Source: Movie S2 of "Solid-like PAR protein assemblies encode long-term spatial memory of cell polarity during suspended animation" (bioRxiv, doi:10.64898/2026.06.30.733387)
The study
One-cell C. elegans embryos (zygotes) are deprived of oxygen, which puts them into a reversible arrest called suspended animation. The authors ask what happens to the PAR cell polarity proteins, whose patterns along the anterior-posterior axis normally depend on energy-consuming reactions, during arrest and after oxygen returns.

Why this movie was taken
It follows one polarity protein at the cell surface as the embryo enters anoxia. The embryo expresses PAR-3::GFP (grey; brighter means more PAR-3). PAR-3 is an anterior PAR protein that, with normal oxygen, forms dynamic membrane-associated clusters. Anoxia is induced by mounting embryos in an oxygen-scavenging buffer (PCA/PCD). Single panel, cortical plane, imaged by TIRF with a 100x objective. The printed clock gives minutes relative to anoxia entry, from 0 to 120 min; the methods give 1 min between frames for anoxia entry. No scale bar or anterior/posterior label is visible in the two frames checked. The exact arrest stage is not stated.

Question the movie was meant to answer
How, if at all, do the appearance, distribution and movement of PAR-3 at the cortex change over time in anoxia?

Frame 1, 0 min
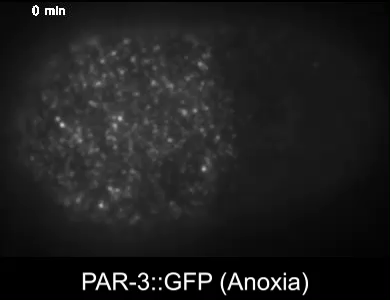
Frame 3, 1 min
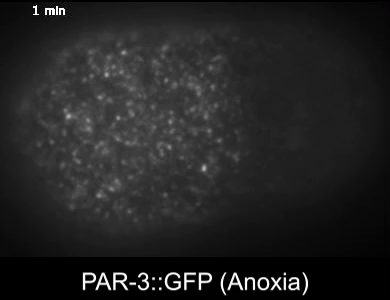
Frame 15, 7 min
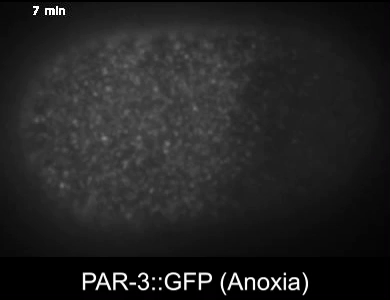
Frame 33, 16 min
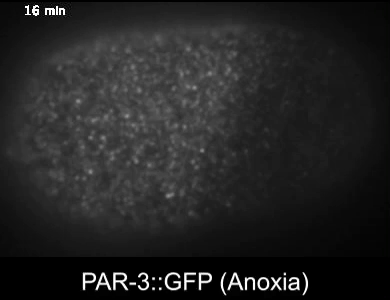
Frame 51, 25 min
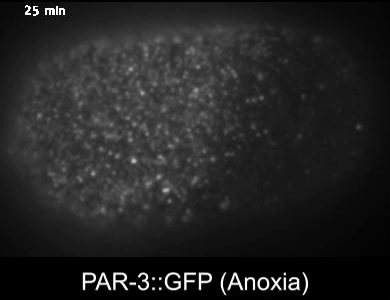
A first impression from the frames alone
Clusters disperse first and then regrow, so anoxia acts in two opposite phases. Seen: punctum contrast falls mainly from 1 to 5 min, is lowest at about 5 to 7 min, then recovers from about 9 to 10 min, and compact long-lived puncta follow. Bleaching cannot explain the recovery. Inference: two energy-dependent activities may fail at different times, for example cortical tension that promotes clustering before kinases that limit oligomerization. Cell-cycle progress before arrest is an alternative for the first phase.

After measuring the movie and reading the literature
PAR-3 clusters fade briefly before anoxia enlarges them
In three of four filmed worm embryos, bright PAR-3 polarity clusters faded during roughly the first 5 to 15 minutes in oxygen-scavenging buffer before regrowing into lasting ones; the likely but untested reason is that the cell cycle was still running and dissolving clusters on its normal schedule.

What cannot be settled comes first. None of the four filmed embryos can be staged, and there is no normoxic, PLK-1-inhibited or establishment-stage comparison. Why the clusters fade is therefore untested.

In the C. elegans zygote PAR-3 gathers in membrane clusters during polarity establishment and disperses as the cell enters mitosis. The source paper reports that anoxia builds PAR-3 into large immobile clusters that store the polarity axis. The first reader saw clusters fade before growing in Movie S2.

The fading is real. Contrast falls to about 0.6 of its start by 5-6 min, in nine of nine subregions, and the start level is regained at about 22 min in absolute terms before doubling. The brightest puncta almost halve while their number does not drop. Mean signal is kept, so this is not bleaching. Blurring the first frame to match destroys fine detail that the real trough retains. Both embryos of Movie S4, wild type and cdc-42(RNAi), repeat it. The Movie S3 embryo does not clearly do so: its brightest puncta change only from 33.6 to 32.2, though recording starts at 2 min. The count is three of four embryos, two of three wild type.

The reader's mechanism, two energy-dependent activities failing in turn, is not supported. The clock starts when imaging begins after mounting, arrest takes 20-30 min, and the fall in S2 is under way at once. Normoxic PAR-3 oligomers lose about half their size soon after establishment, with steady number, because PLK-1 dismantles them. The simplest account is that the cell cycle runs on and dissolves clusters until energy loss stops it. I put this at 0.6. Against it, membrane PAR-3 stays level or rises in wild type, whereas in normoxia it falls; the S4 wild-type trough is late and broad; and S3 barely dips. Extra membrane loading early in anoxia may contribute or be the cause.

The paper holds the ingredients. It describes PLK-1 dissolution in late-arresting embryos and convergence by two hours, yet says clusters were maintained and became more prominent. Its cluster counts skip the dip, Fig 3A's 10 min inset shows a more diffuse state without comment, and Figs 4 and S4 plot asymmetry or posterior clusters only. Fig 2D, by eye the same embryo, begins at 10 min near the trough.

What remains new is a short time course in three embryos, a modest addition: growth measured from 10 min overstates growth from zero. A dip in establishment-stage or PLK-1-inhibited embryos would overturn the cell-cycle view.

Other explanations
1. Loss of contractility or cortical flow in early anoxia disperses clusters (first reader's idea), about 0.15. For: domain area grows and the S2 boundary moves posteriorly from about 212-226 px to 225-240 px within 4 min. Against: flow stops and the furrow relaxes at the normal maintenance transition too, so this does not discriminate; no myosin or ATP readout.
2. Early energy loss changes membrane exchange, loading many dim molecules before coarsening, about 0.2. For: membrane PAR-3 rises while contrast falls in S4 wild type; in S3 the mean rises with puncta unchanged; midplane PAR-3 rises from t0 (Fig 2E). In the one cdc-42(RNAi) embryo posterior spots grow (SD 1.7 -> 5.6) while anterior texture shrinks (23.5 -> 15.8) over 0-7 min. Against: the paper assigns this shift in late aPAR-depleted embryos to dissolution releasing free PAR-3, so it may be part of the main explanation.
3. Artefact of focus, TIRF angle, bleaching or motion, about 0.05. Against: blur test passes in the three dipping embryos, mean not lost, three embryos. For: background jumps in S2 between frames 1 and 3 (posterior 24 -> 30), so settling occurred; an added offset does not alter band-passed SD, but a small change of evanescent excitation cannot be ruled out from one channel.

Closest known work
Nearest, opened (passages): PMC11383301 (Lang et al. preprint). Same: PAR-3 oligomer size falls fast at onset of maintenance, then slows, towards about 50%, with number about constant. Differs: normoxia only, no regrowth, PAR-3 density falls as well.
PMC7859328 (PLK-1 review; passages): PLK-1 disassembles PAR-3 clusters in maintenance, citing Dickinson 2017. Differs: no anoxia.
PMC5563072 (Rodriguez 2017; passages): clustering decreases on entering maintenance. Differs: no anoxia.
PMC10238861 and PMC1343549: seen in search only, not opened. Dickinson 2017 and Wang 2017 themselves were not found by search. No dip-then-growth of PAR clusters in anoxia was found.
What is left as new: only the time course, an early fall before the reported growth, in 3 of 4 embryos.

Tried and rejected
Bleaching, defocus (blur-matched control), motion smear, saturation, splices (only paired duplicate frames), dilution by domain growth and additive background were each checked. The earlier claim that all three further embryos repeat the dip was withdrawn after the brightest-punctum measure found no clear dip in S3. Normalising cdc-42(RNAi) by its posterior was discarded because the posterior gains PAR-3. The lower-edge gradient in a check lies on the caption border and is not used as focus evidence. S3's PAR-6 channel is noisy and drifting; no PAR-6 claim.

